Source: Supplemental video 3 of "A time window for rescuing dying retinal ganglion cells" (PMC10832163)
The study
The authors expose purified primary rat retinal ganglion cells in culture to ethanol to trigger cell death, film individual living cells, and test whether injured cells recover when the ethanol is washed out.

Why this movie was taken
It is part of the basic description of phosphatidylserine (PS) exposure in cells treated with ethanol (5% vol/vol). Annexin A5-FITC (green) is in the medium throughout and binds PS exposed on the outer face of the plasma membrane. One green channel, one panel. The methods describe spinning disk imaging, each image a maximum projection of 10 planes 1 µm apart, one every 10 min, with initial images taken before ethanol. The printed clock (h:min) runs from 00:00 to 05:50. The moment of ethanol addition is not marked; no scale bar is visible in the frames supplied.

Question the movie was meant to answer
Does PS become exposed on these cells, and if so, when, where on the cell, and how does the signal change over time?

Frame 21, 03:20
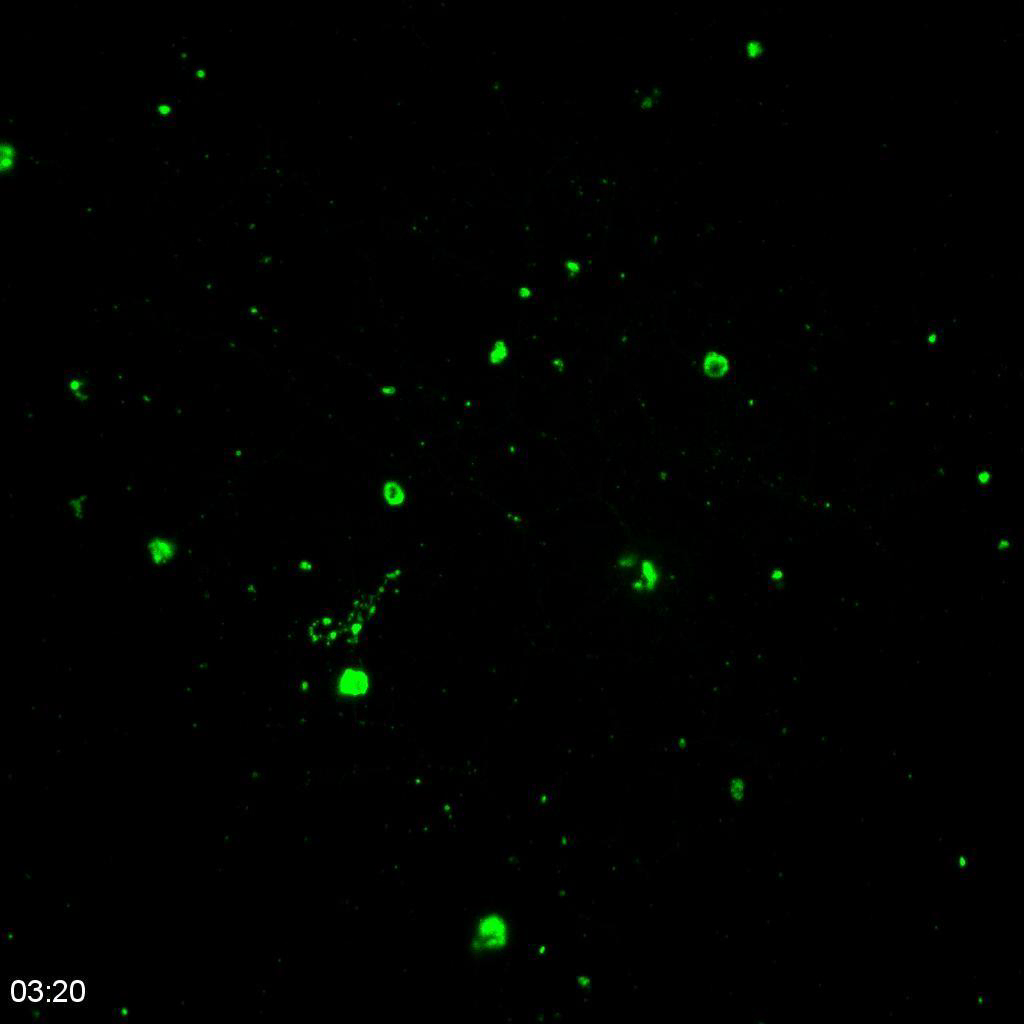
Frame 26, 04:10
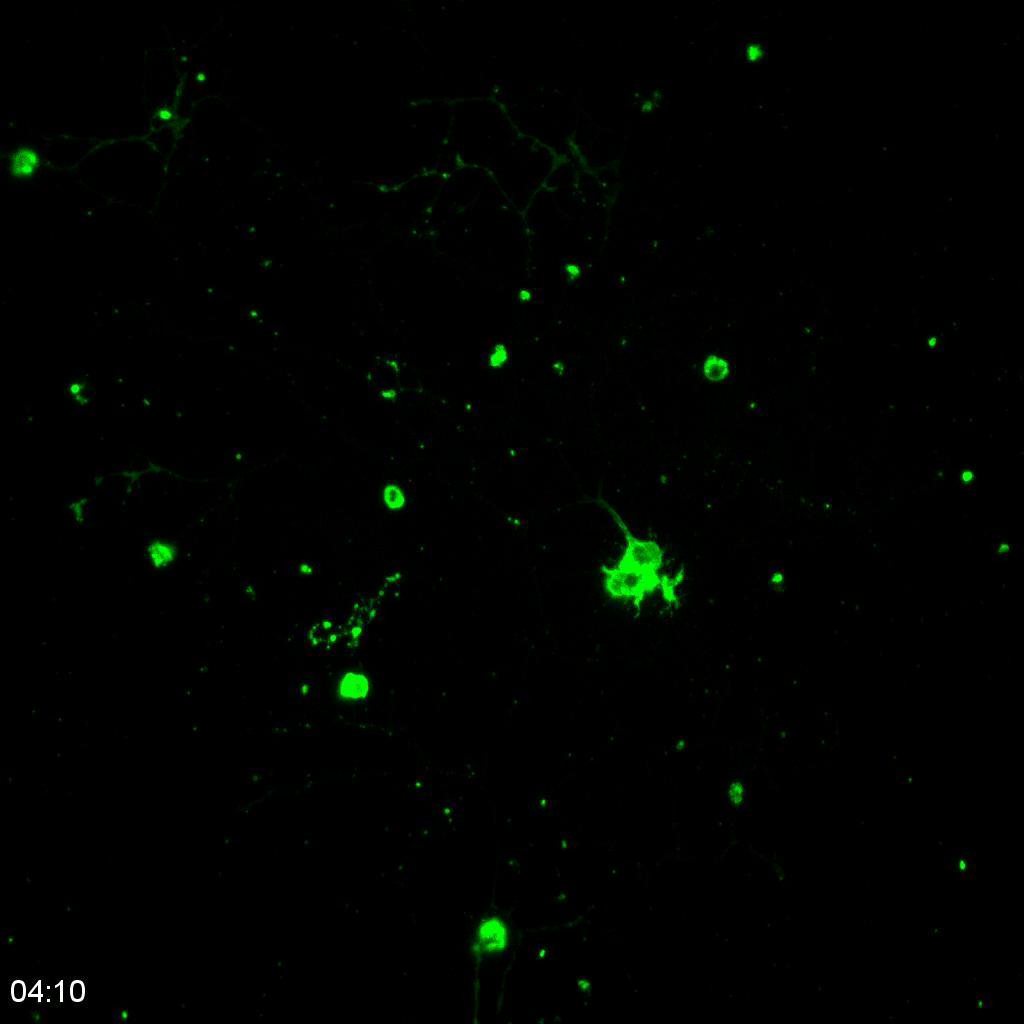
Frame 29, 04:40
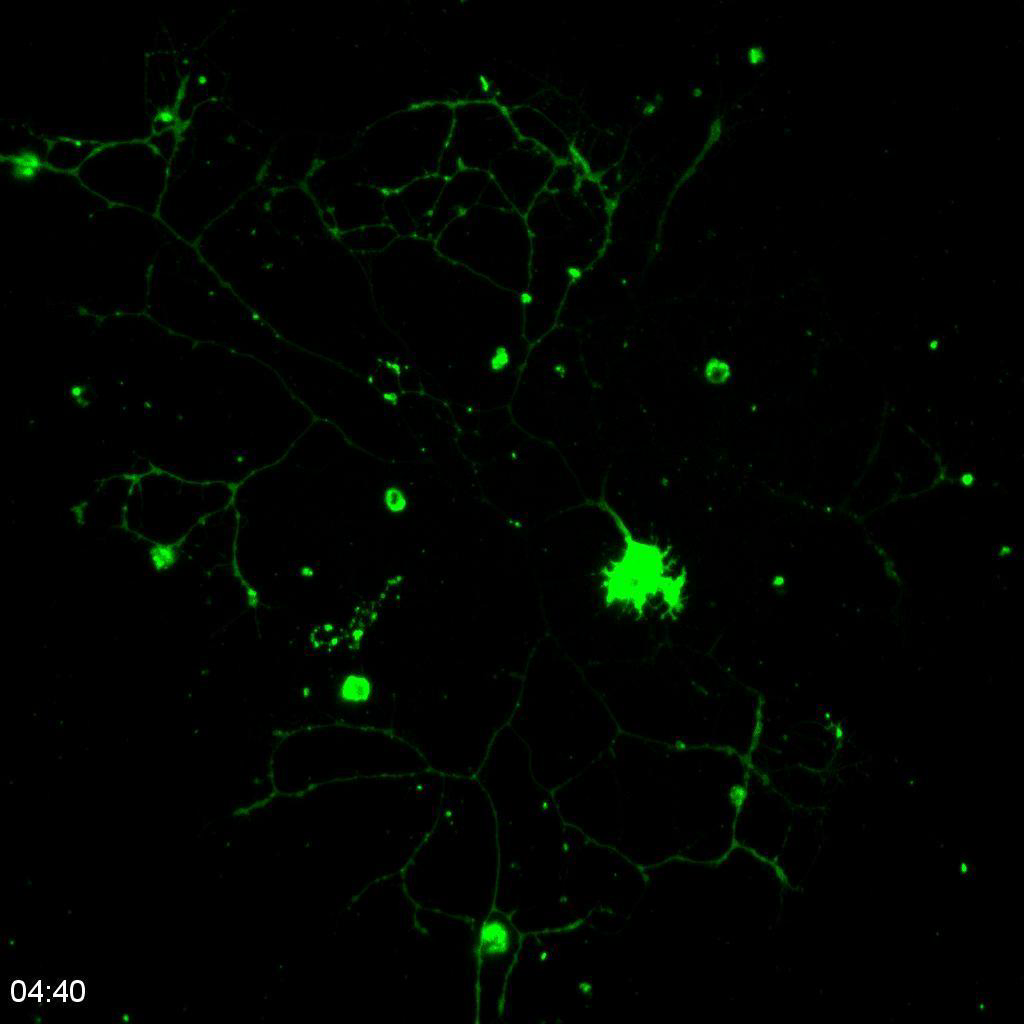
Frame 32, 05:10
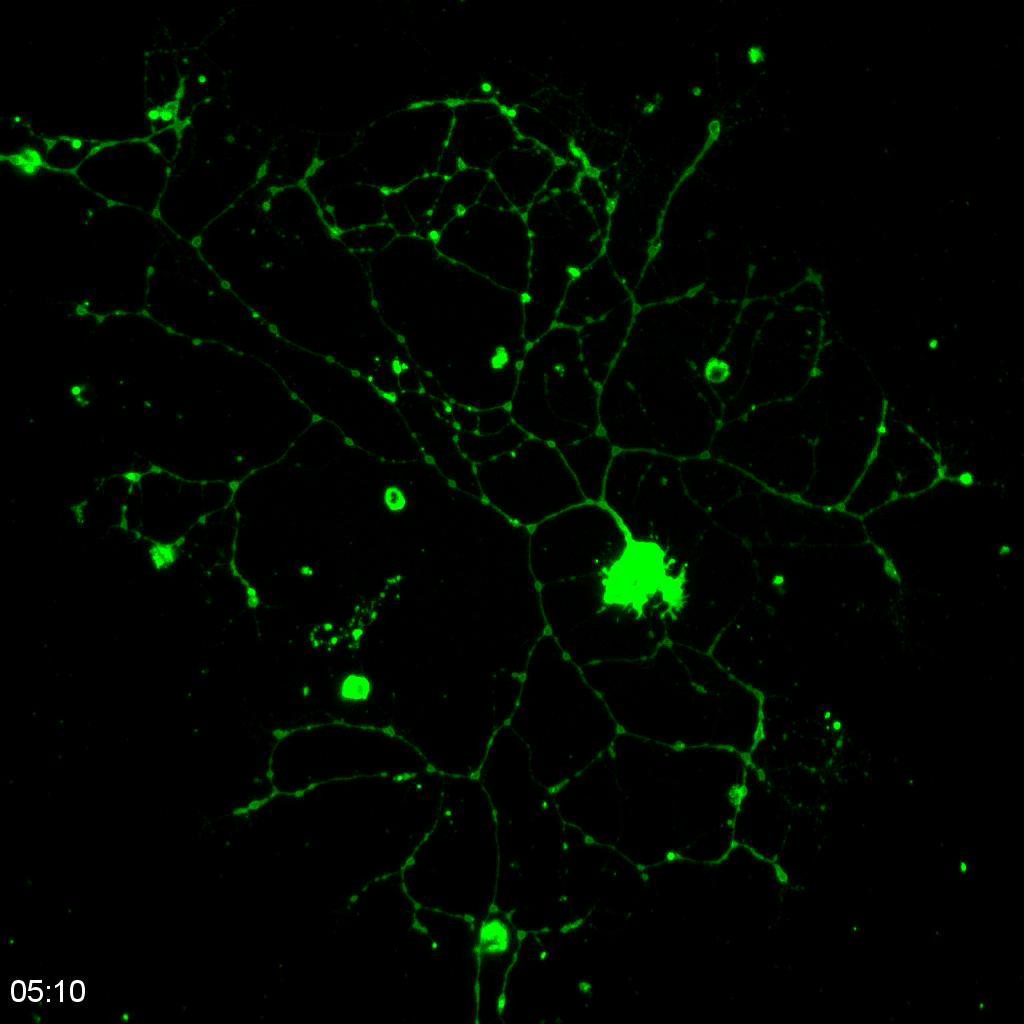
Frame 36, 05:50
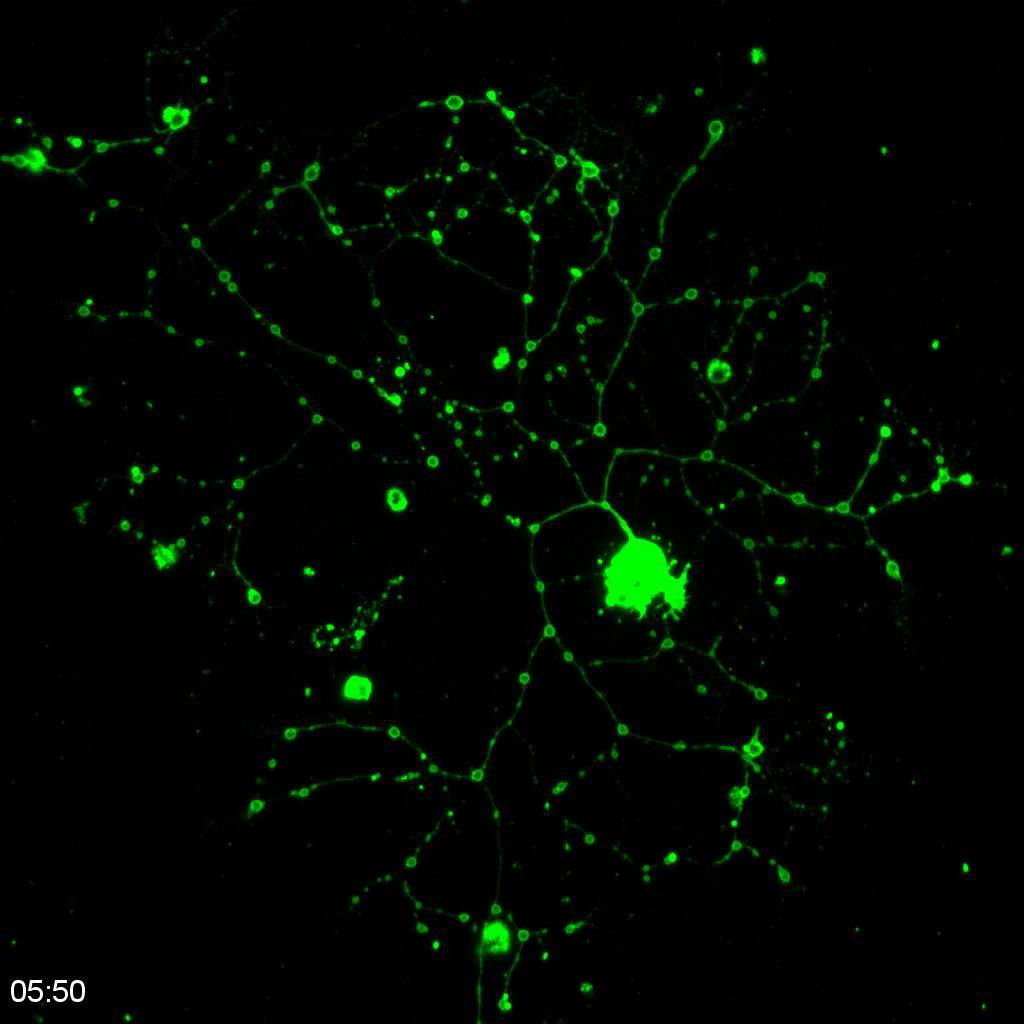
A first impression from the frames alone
PS exposure is staggered along the arbor, but large swellings form almost together. Frames: annexin reaches upper branches from 03:50, left branches by about 04:20, and the central trunk and upper-right branches only around 04:50 to 05:00. Obvious rounded swellings become widespread in all of them between about 05:00 and 05:20, and the soma edge smooths into a dome at about the same time. The lag from exposure to swelling is therefore about an hour or more in early branches and only 10 to 20 minutes in late ones. Small beads in the upper arbor by 04:40 blur this partly. Inference: swelling is not a fixed-delay local consequence of PS exposure. A cell-wide trigger, such as loss of ion and volume control or collapse of the cytoskeleton, could drive it while exposure follows its own local timing.

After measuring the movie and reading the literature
Staggered membrane signal, near-simultaneous beading in one neuron
In one dying retinal neuron, a membrane death signal reaches different branches over about 40 minutes, yet 84 of 92 measured branch pieces become half-beaded within the same 30 minutes, so the wait from signal to beading is longer in early branches (about 43 minutes) than in late ones (about 16); the cause is untested.

Three needed tests are missing or inconclusive. Only one cell could be tested for the whole-arbor claim; the second ethanol movie was not synchronous overall (slope 0.71, rho 0.34). Branches at equal distance from the soma gave slopes too imprecise to decide. No membrane dye, calcium or volume signal exists, so the cause is untested.

What is seen is this. Annexin labels distal upper, left and lower branches first, the central trunk and right side last. Of 105 traced segments, 92 became beaded. Half-maximum labelling spans frames 27.6-31.2. Beading reaches half its rise at frames 31-34 in 84 of 92. Across exposure quartiles labelling moves from 28.0 to 30.8, but beading stays at 32.1-32.4, so lag falls from 43 to 16 min. Slope is 0.03 (CI -0.15 to 0.21), and 74 individual beads agree.

Because the movie ends while beads still grow, late events are compressed. I therefore shifted the cell's own early-branch curves to each exposure time. A fixed lag then predicts slopes of 0.24-0.62 (half-rise) and 0.42-1.03 (onset); observed are 0.03 and 0.29. A single fixed delay fits poorly. Late branches are smooth when first visible, so their beads were not merely hidden.

The first reader overstated several points. Lags of an hour or more occur in only 5 of 23 early segments. Beading is gradual and begins about 10 min sooner in early branches. Spread in beading time (SD 9 min) is only slightly less than in exposure (11 min). The soma dome is visible along one margin only.

A cell-wide clock is my first choice at about 50%. Against it, exposure is tied to distance (rho -0.71), lag rises with distance (rho 0.67), distance-matched pairs retain some coupling (beading 0.5 frame later per 1.6 frames of exposure), and pooled regression prefers neither model. A delay that is longer distally remains at about 30%.

The paper uses this cell as a soma-origin example and says beading occurs along with PS exposure. Its Fig 3C,D already show smooth labelled neurites at 07:30 and swollen ones at 08:00. I found no lag comparison there. The nearest opened work orders calcium, PS exposure and fragmentation in single axons; PS exposure is known to be separable from degeneration. What remains is an unequal lag within one arbor, in one cell.

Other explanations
(1) Local delay that depends on position, longer distally (about 30%). For: lag vs distance rho 0.67; exposure vs distance rho -0.71. Against: the delay would have to offset exposure time closely. Not excluded. (2) Fixed local delay blurred by scatter and the movie's end (about 12%). For: cut-off lowers its expected slope to about 0.45; within-distance intervals include such values. Against: whole-arbor slopes lie below its range for both metrics. (3) Detection artefact (about 5%): shape is invisible before annexin binds, which floors beading time in late branches, and label shifting from shaft to bead could mimic beading. Against: late branches first appear smooth; large rings form; a floor cannot delay early branches. (4) Outside disturbance near 05:00 (about 3%). For: all branches change together. Against: no drift or brightness step at frames 30-33; control shows no beading, though it had no labelled arbor.

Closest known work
Nearest: PMC8612704 (opened, passages): single cut sensory axons; calcium influx, annexin about 0.5 h later, then fragmentation; absolute times vary, relative times are consistent. Same: live ordering of PS exposure and late breakdown. Differs: separate axons, no branches of one neuron compared. Left as new: the lag from exposure to beading is unequal among branches of one arbor (43 to 16 min), in one cell. PMC6214901 (opened, passages): PS exposure decoupled from degeneration by drugs; no within-cell timing. PMC8448818 (opened, passages): retinal ganglion cells in ionophore; PS-rich blebs, beading, soma swelling; cites PS before morphology and a propagating PS wave; no branch lag in passages read. PMC7508847 (opened, passages): spheroids before 'near synchronous' axonal disintegration; no PS timing in passages read. Abstract only: PMC12502544, PMC8910107, PMC10329692.

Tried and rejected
Threshold width as beading measure: noisy near crossings. Soma solidity: contaminated by spreading label and neurites. Pooled regression: did not discriminate. First null with sharp rise too favourable; replaced by noisy ramp, then by the cell's own curves; one run crashed. Distance-matched test: inconclusive. Second ethanol movie: not synchronous overall. Searches found no direct match. Could not be run: membrane dye before annexin, calcium, ATP or volume reporters, more cells.

